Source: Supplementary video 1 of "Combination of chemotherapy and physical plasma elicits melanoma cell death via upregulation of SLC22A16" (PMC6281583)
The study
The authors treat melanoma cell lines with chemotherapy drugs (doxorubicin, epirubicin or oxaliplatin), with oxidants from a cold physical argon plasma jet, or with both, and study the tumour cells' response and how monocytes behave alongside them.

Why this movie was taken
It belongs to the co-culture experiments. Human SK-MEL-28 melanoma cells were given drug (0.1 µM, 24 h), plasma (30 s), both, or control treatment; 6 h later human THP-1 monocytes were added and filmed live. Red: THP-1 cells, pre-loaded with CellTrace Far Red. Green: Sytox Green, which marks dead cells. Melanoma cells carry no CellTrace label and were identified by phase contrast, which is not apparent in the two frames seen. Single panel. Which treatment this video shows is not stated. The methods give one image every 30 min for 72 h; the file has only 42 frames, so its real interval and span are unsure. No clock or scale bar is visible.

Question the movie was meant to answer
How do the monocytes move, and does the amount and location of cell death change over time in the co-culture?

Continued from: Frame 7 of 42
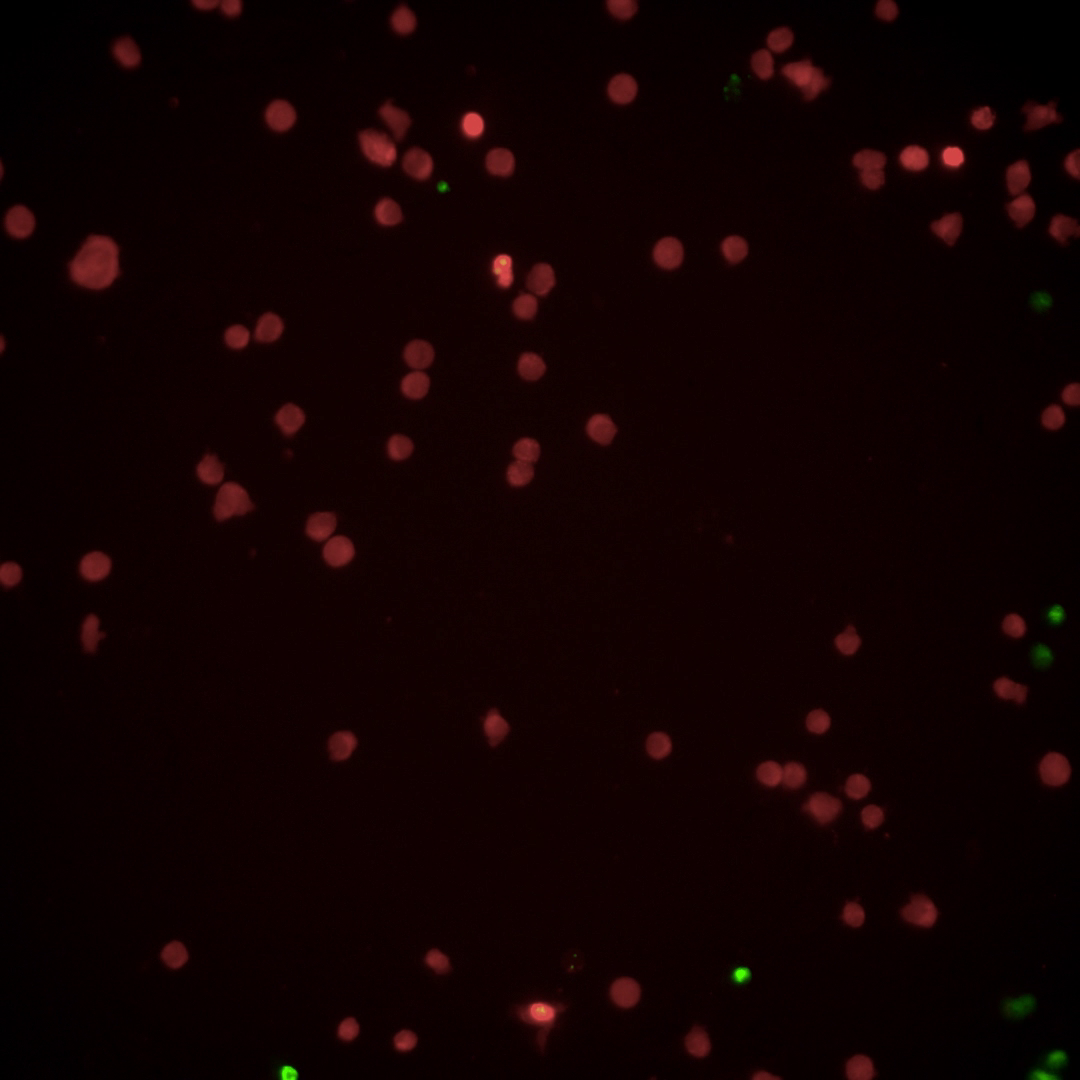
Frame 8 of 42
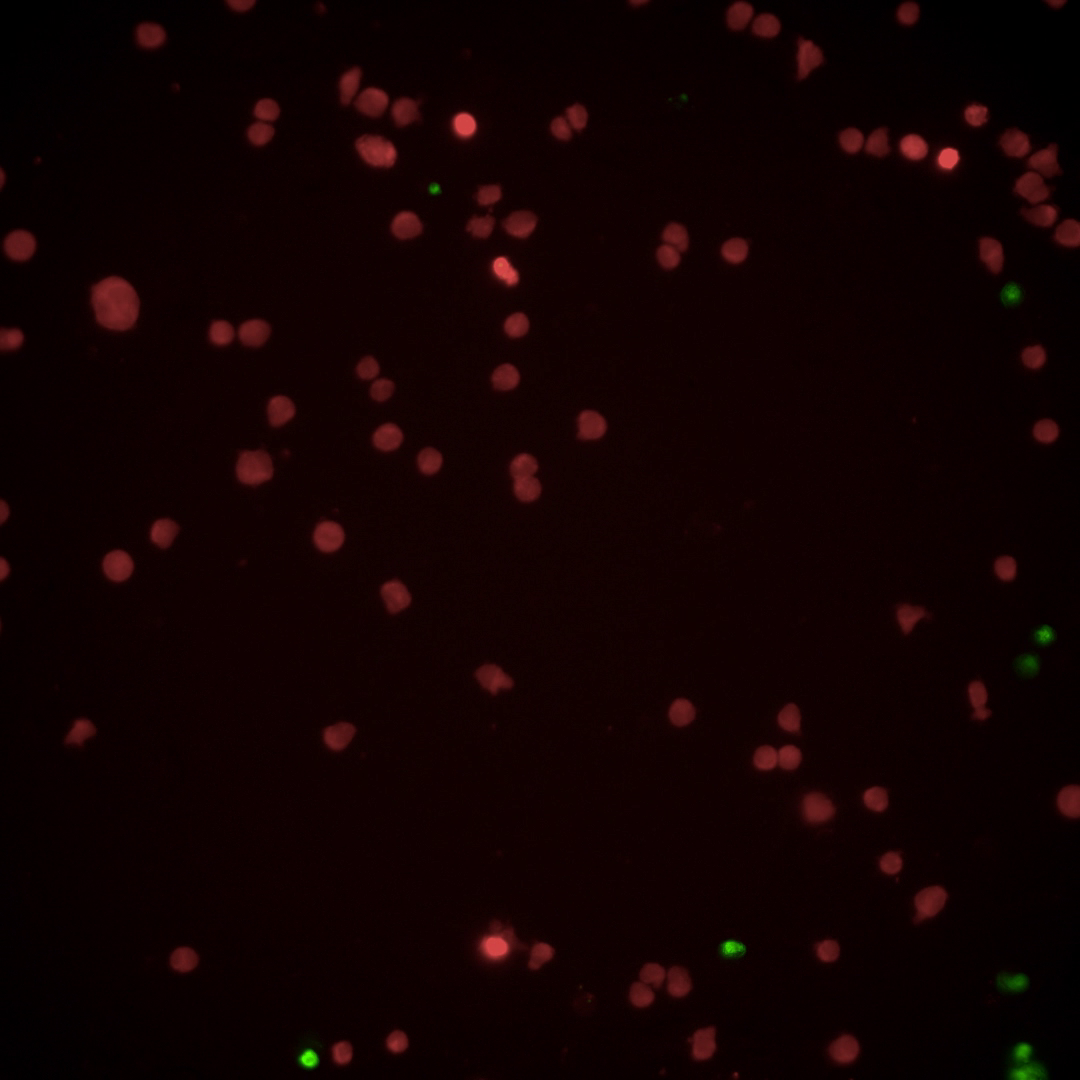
Monocyte division is now the clearest activity. In at least three places, including the upper left, the top centre and right of the upper group, a large round monocyte has apparently given way to two smaller, touching ones of similar CellTrace brightness. Cells normally round up for mitosis and split the label, so repeated replacements fit division better than chance meetings. The suspected daughters below the upper group still travel together. THP-1 is a proliferating leukaemia line, so new pairs and clusters need not mean recruitment.

The lower, bright-cored monocyte has moved about two to three cell widths. Its core is now smooth, with dim lobes beside it and no visible Sytox spots. This fits a phagocyte carrying degrading cargo, but CellTrace glare or focus could hide the dye. The upper dying monocyte's Sytox signal is weaker too, and its two former neighbours have apparently moved off, while others lie nearby.

Death outside the monocytes has not clearly risen: the top remnant is fading, and the lower-right bodies have mostly moved further into view.

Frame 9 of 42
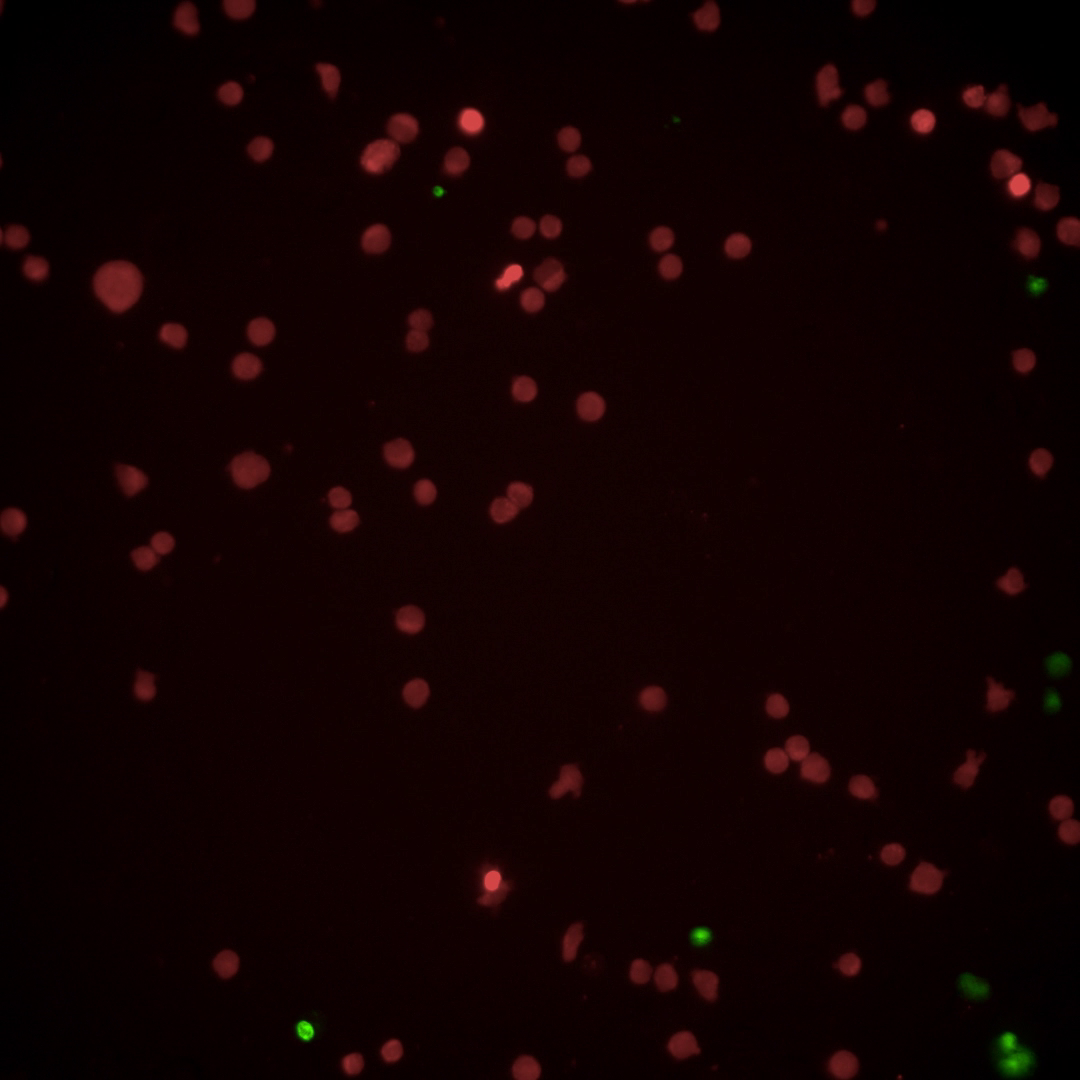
Monocyte division continues, and recently formed pairs are coming apart. At least two more large round cells at the left have apparently each given way to two smaller, touching cells of similar CellTrace brightness. Suspected daughters at the upper left, top centre and right of the upper group have opened gaps between them, as expected once they round up and crawl independently, so division is adding cells without building stable clusters.

The lower bright-cored monocyte has travelled another two to three cell widths. Its compact core again sits against a dimmer cell with tapered edges, supporting a living cell carrying condensed material. The upper dying monocyte remains lobed, and its Sytox spots are no longer visible, consistent with DNA loss or a focus change. Nearby monocytes stay separate from it, with no sign of engulfment.

At the right, ragged crawlers move near Sytox-positive bodies without clearly taking them up. The same remnants persist, the top one nearly faded, so no new death is apparent.

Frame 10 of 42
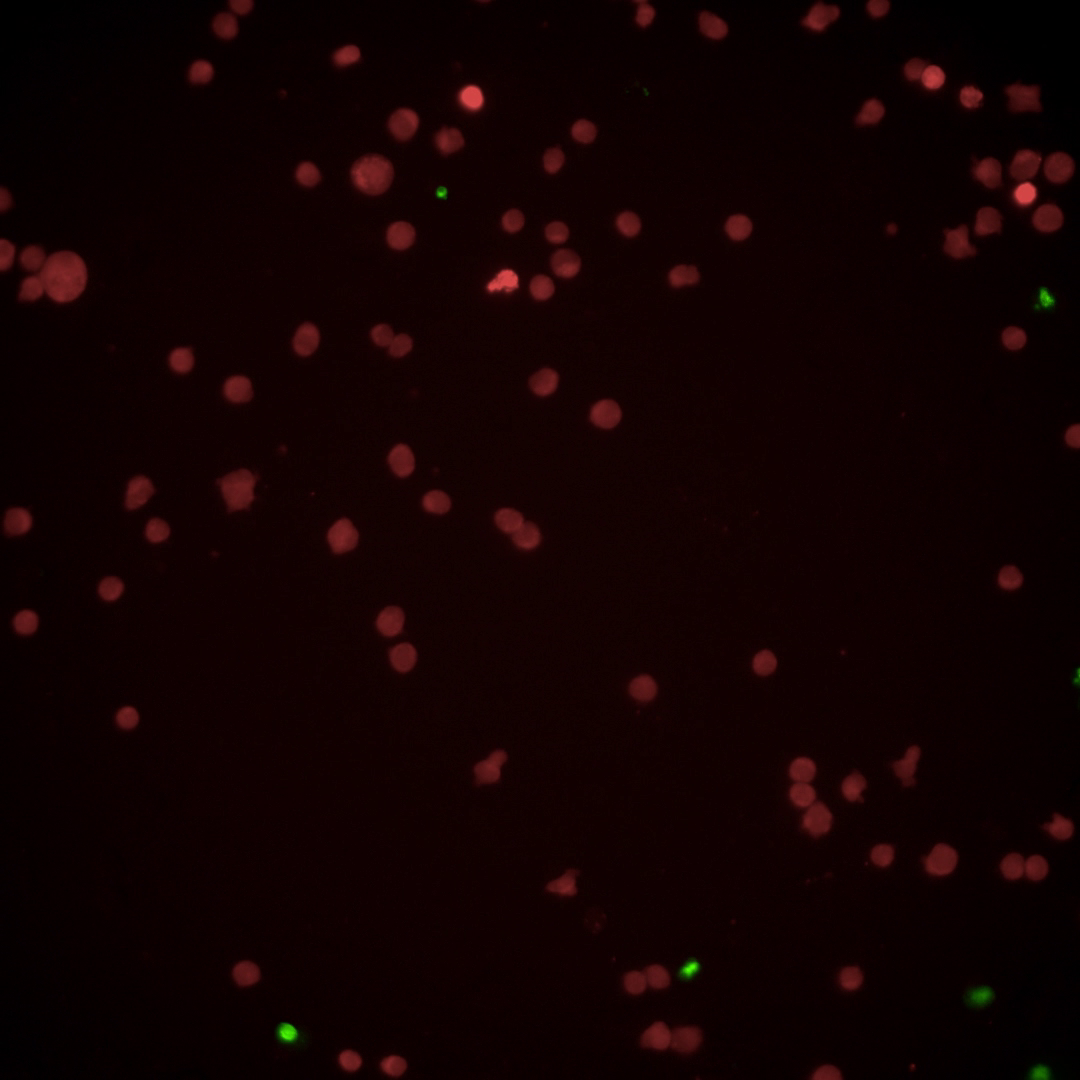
Newly divided monocytes are mostly dispersing, though one suspected division may have reversed. Pairs at the upper left, top centre and right of the upper group have wider gaps or have scattered, but two touching cells left of centre are now replaced by one larger cell of similar combined volume. That could be failed cytokinesis or one cell overlying the other; if neither cell had divided, my earlier count was too generous. The oversized monocytes, possibly polyploid, are also active: one now has pointed corners, suggesting adhesion, and the largest has moved about one diameter to touch two smaller cells.

The lower monocyte's bright core is no longer visible in either nearby crawler, so I cannot follow that cell securely. Digestion this abrupt seems unlikely; release, detachment or defocus is plausible, leaving the engulfment case unresolved. The upper dying monocyte has become ragged without Sytox, consistent with corpse breakdown.

Death elsewhere does not rise: the top remnant is down to specks and right-hand bodies are leaving view.

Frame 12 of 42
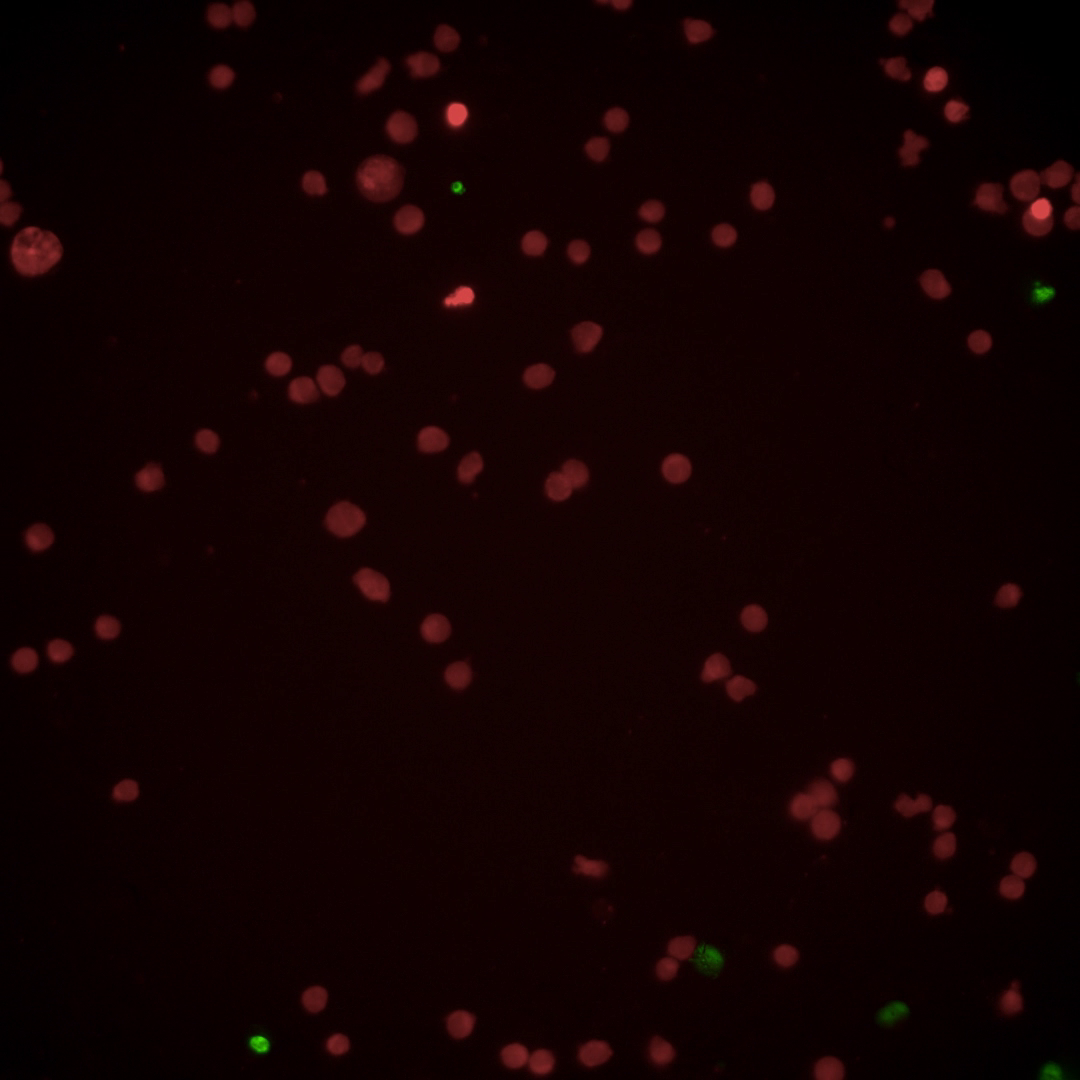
One of the two largest monocytes is swelling. Its width has grown by about a fifth since frame 8 while its total CellTrace has hardly changed, so the same label is spread through a larger outline, as expected from water uptake or flattening rather than growth. Both of the largest now look mottled, probably from vacuoles or multiple nuclei. The pointed, oversized monocyte has travelled about four ordinary cell widths and rounded up, consistent with losing adhesion or preparing to divide.

The other monocytes are still crawling rather than homing to corpses. Left of centre, three converge on an existing close pair with no Sytox-positive body among them, so migration alone can build a loose group. The two monocytes that lined up beside the upper corpse have moved off, while its ragged outline has become a smoother teardrop, still without Sytox. A bright-cored, ragged monocyte appeared briefly near the lower edge. If it is the lost phagocyte candidate, digestion did not remove its core.

Near the lower edge, one Sytox-positive body has become broader, dimmer and granular, suggesting chromatin dispersal or defocus. A monocyte touches it without visible uptake. Another remnant shifted about three cell widths, probably carried, and total death has not risen.

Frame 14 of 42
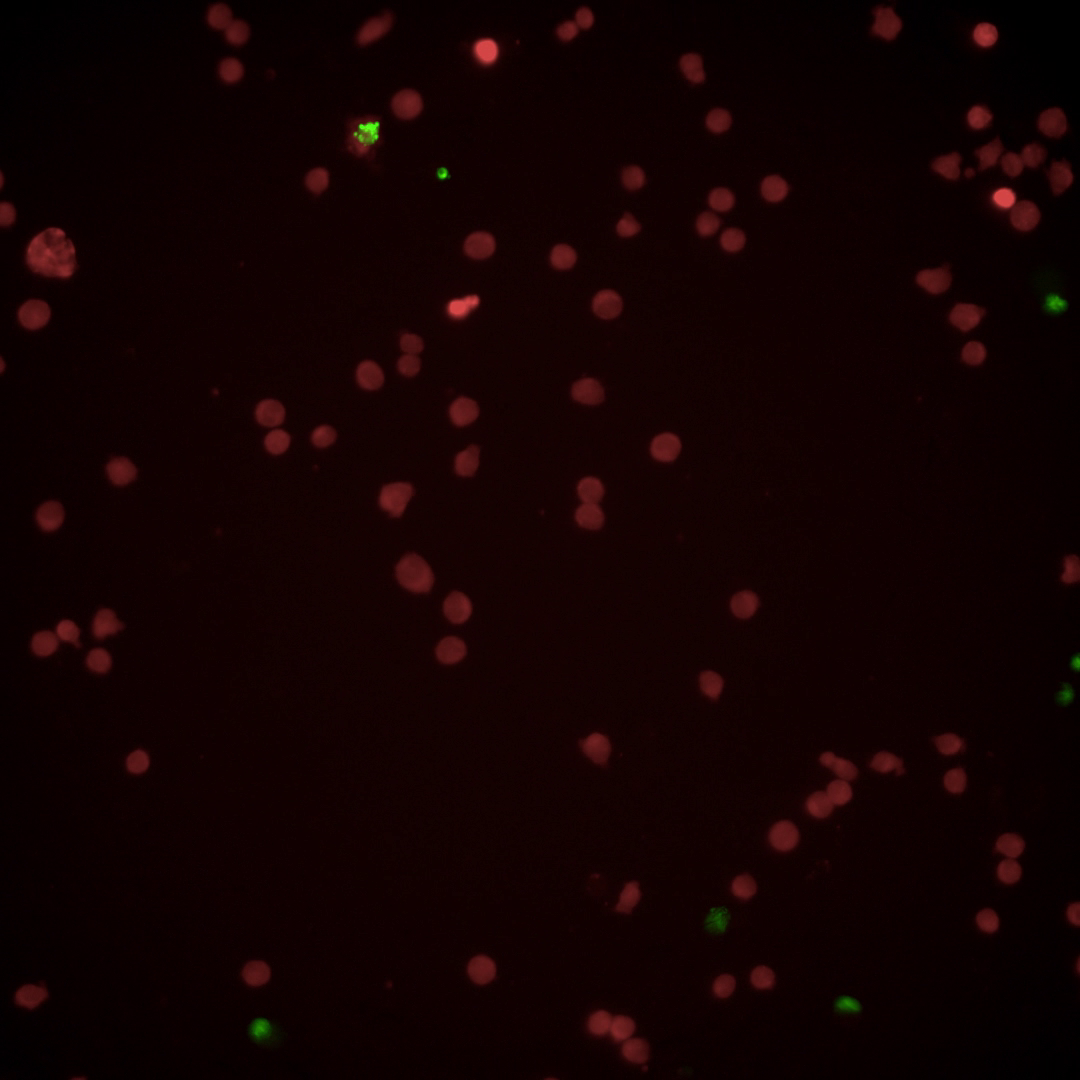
One of the two oversized, mottled monocytes has probably died, the first clear new death in the monocyte population. Where it lay in the upper left, there is now a ragged, dim CellTrace remnant holding intense Sytox. Its membrane failed within one frame: Sytox first filled a single dense mass, then resolved into clustered spots as the signal fell. About half of its CellTrace went in the same frame, which suggests that soluble labelled proteins leaked out and bound ones stayed, a lytic end unlike the upper corpse, which remains compact and bright. The cell had been swelling beforehand, and in fibroblasts swelling alone is enough to activate the membrane-rupture protein NINJ1 (PMC10657445); whether NINJ1 acts here is unknown. The many spots would fit a fragmented or multinucleate nucleus, perhaps after failed divisions, so the earlier mottling may have been a sign of distress. The other giant is still mottled, with a more irregular outline, but excludes Sytox.

Monocytes do not converge on the new corpse; one stays nearby, and an elongated one beside it moved off. Near the lower edge, the granular Sytox body has shrunk, and the monocytes touching it have left without visible uptake. Two Sytox bodies at the right margin probably drifted in.

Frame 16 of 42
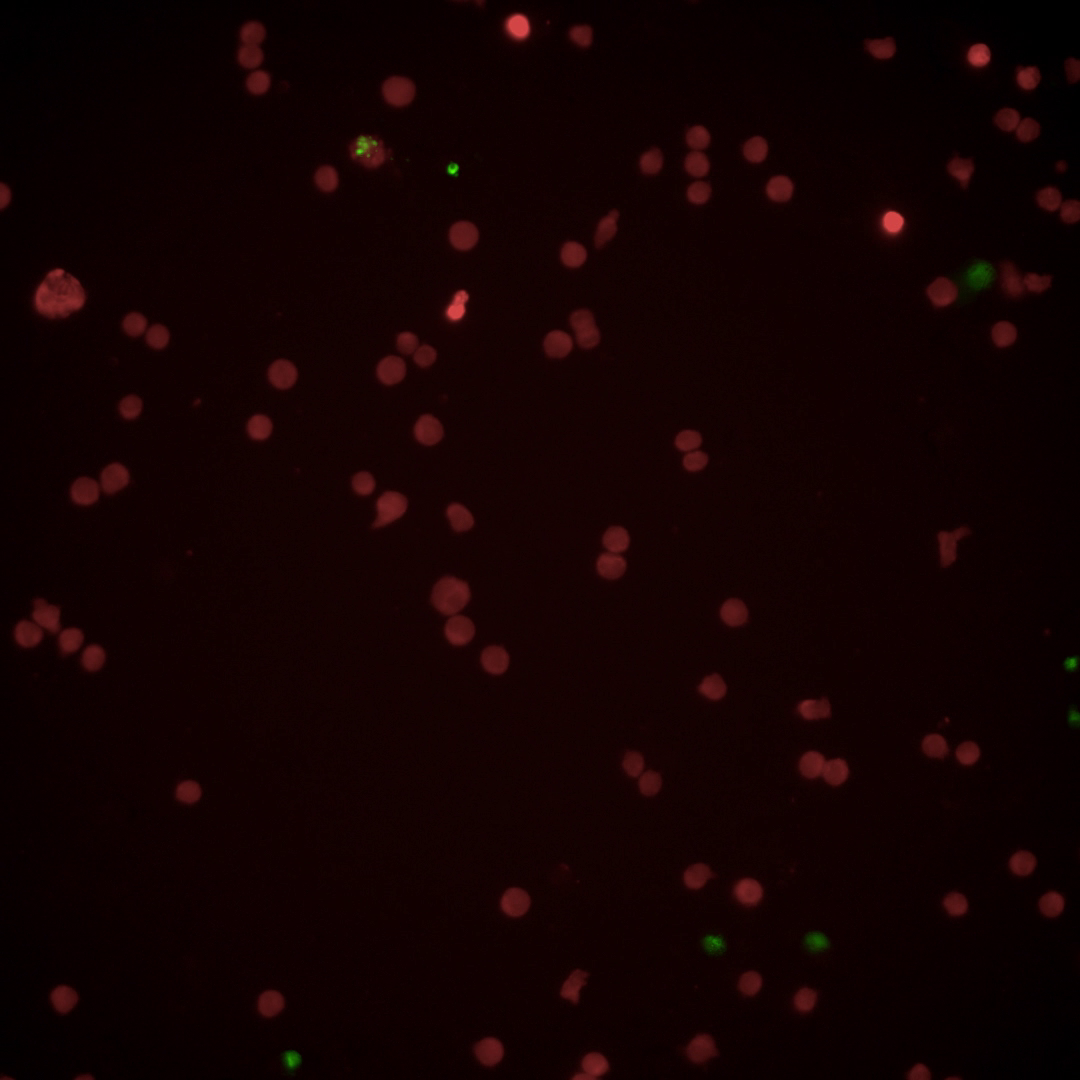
The fresh giant-monocyte corpse is breaking down without being cleared. Its Sytox cluster has faded over two frames to separate dim spots inside a rounded, speckled CellTrace remnant, consistent with chromatin breakdown and further leakage. Its single neighbour stays about a cell width away. The other giant remains mottled but still excludes Sytox.

At the upper right, a Sytox-positive body, probably one previously near the margin, has moved about three cell widths to lie between monocytes, then grown broader and dimmer. Monocytes now border it, one ragged, but the corpse travelled more than they did, and no CellTrace surrounds it, so neither attraction nor uptake is shown. Nearby, several living monocytes clustered briefly without a corpse and partly dispersed.

Division continues: right of centre, an isolated large, round monocyte has become two smaller, touching, flattened cells, the clearest such case yet. Lower down, a pointed monocyte probably rounded up, then split. No new death is evident.

